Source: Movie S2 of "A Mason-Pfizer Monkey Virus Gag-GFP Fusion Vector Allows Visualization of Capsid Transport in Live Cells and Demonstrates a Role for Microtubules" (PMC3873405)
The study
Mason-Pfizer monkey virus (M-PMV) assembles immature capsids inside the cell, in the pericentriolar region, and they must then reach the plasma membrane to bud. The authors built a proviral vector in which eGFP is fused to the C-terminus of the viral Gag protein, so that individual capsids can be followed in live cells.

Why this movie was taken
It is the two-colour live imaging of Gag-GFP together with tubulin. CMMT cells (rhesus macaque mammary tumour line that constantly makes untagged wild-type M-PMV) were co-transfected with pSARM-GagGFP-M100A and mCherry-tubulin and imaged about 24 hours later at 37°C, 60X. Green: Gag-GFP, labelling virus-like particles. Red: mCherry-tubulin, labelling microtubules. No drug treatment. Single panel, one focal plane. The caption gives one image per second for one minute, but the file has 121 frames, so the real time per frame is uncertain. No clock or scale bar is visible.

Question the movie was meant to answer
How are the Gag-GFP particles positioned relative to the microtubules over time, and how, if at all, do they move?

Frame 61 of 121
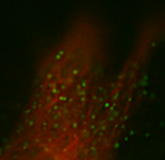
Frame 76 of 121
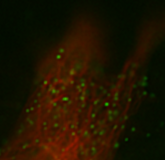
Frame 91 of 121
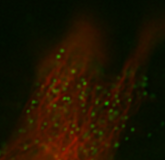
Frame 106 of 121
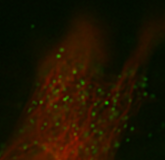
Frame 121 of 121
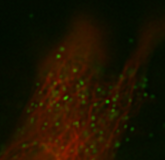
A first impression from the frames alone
One stationary punctum is a recurring meeting point for mobile ones. Seen: a punctum that hardly moves is met by the outward runner around frames 59-62. A second mover starts inward close to it around frame 66. After dwelling about 40 frames near the end of the basal bundle, a punctum hops out around frames 110-114 and settles beside it, still there at 121. Inference: the dweller is probably the same particle as the inward mover, and the site may be a microtubule crossing, bundle end or docked endosome where cargo pauses or changes track. Three encounters in one spot could also arise by chance in a crowded plane. The notes treat these events separately.

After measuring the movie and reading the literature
Two meetings in a crowded spot, not a hub
Two moving virus particles come up to one nearly still particle during the movie, one passing without a clear stop and one ending beside it, but in so crowded a cell two meetings do not show that the spot is special.

First, the limits. Whether a track junction or docked endosome lies at the site cannot be tested here: there is one focal plane, no endosome label and no resolved filament. The test that could be run, visits against randomised tracks, gives no excess that survives correction.

Seen: one Gag-GFP punctum stays near (75,124) from frame 1 to 113, with no frame step above 1.6 px. Two of the three proposed encounters are contacts with it. The outward runner overlaps it at frame 61 and emerges tipward at 62-63, at about 5 px per frame on either side; a slowing shorter than a frame would be missed. The later hopper comes to rest about 2.8 px from it at frames 111-113 and stays to the end, with site brightness rising accordingly.

The second encounter is not one. The inward mover appears 7.6 px away, beside a dim neighbour, and moves off; puncta here are typically 6.6 px apart.

The first reader's guess that the dweller is the inward mover is well supported: one bright spot can be followed from frame 65 to the hop. Its long wait is 6-10 px inward of the fixed punctum, not at it.

Are two contacts unusual? With 23 movers displaced in random directions, 0.56 visits are expected at this punctum and two were seen (P = 0.12); 6 of 76 anchored puncta had two or more, and 97% of random sets contained such a site. Nine detector settings agree, P = 0.06-0.26. Against me: displacing movers only sideways gives P = 0.01 for this site, or 0.075 after allowing for choosing among 76 sites; at 2.5 and 5 px the corrected values are 0.99 and 0.66. Multiply visited sites are at the upper edge of chance. The detector recovers the runner; an earlier linker did not and was discarded.

The best reading is chance in a crowded plane, about 75%. A shared track past the site is the main rival; both outward passages use the same corridor. A capture site is untested and unlikely, since one of two contacts went through. The punctum also brightens and dims without a visible arrival, which I cannot explain.

The source paper already describes still capsids on tubules, two-way runs, stalls and apparent track switching, though no meeting site; Figure 6 follows another particle. Pausing at microtubule ends is known for other cargo. Movie S1 cannot test it. Interest is low.

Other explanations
(a) A shared track passing near S, about 18%. For: the runner and the later hop both go outward through about (74-77,131-123), beyond the bright basal bundle; the sideways-shift test gives P = 0.01 before correction for site choice. Against: corrected P is 0.075 or more, only two passages share the corridor, and single filaments are not resolved at S.
(b) A microtubule crossing, bundle end or docked endosome where cargo pauses or switches, about 6%. For: the dweller waits near the tip of the bright bundle and its last run ends beside S. Against: the runner crosses S without a resolved stop; the long dwell is 6-10 px inward of S, not at it; local red at S is unremarkable (86th percentile; band-passed 84th); no endosome marker.
(c) Artefact (bleed-through, drift, linking), about 1%. Against: checks. One automatic 'third visit' at frames 39-45 was S shifting slightly and linked to a dim neighbour; it was removed. The single setting that gave 3 visits added a frame 1-14 track that I did not check by eye.

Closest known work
Nearest opened: PMC3873405, the same movie; it already describes still capsids, runs, stalls and apparent track switching. What is left as new is only the description of two contacts at one punctum, not shown to exceed chance. PMC6212865 (opened at passages): same Gag-EGFP vector, capsids co-transported with Env vesicles; no meeting-site analysis in the passages read. PMC7873188 (opened at passages): synaptic vesicle precursors pause at microtubule ends before transfer; similar pause idea, but worm axons; its reference list includes Che et al. 2016, 'Cargos slow down when crossing stationary organelles', known to me here by title only. PMC12937800 (abstract only): pause-and-run motility of vesicles. PMC6823667 (abstract only): crowding and stalled organelles in axons.

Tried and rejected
A whole-field linker gave zero visits, even for the visible runner, because linking breaks at merging; it failed its positive control and was discarded. It was replaced by detection after subtracting a moving temporal percentile, which recovers the runner. The first pass gave S three visits, P = 0.03; removing the false one gave P = 0.12. Added on review: nine detector settings, a run-end map and local density, and a sideways-only null with correction for site choice; the sideways result counts partly against my reading and is reported. S is not constant: its DoG peak rises from about 22-23 (frames 1-30) to 32 (frames 41-70) and falls to 23 by frame 100. No visible arrival explains the rise in frames 30-53; a focus change or an unresolved second particle are both possible. Movie S1 is too slow. Not run, impossible here: depth information, endosome markers, resolved filaments.

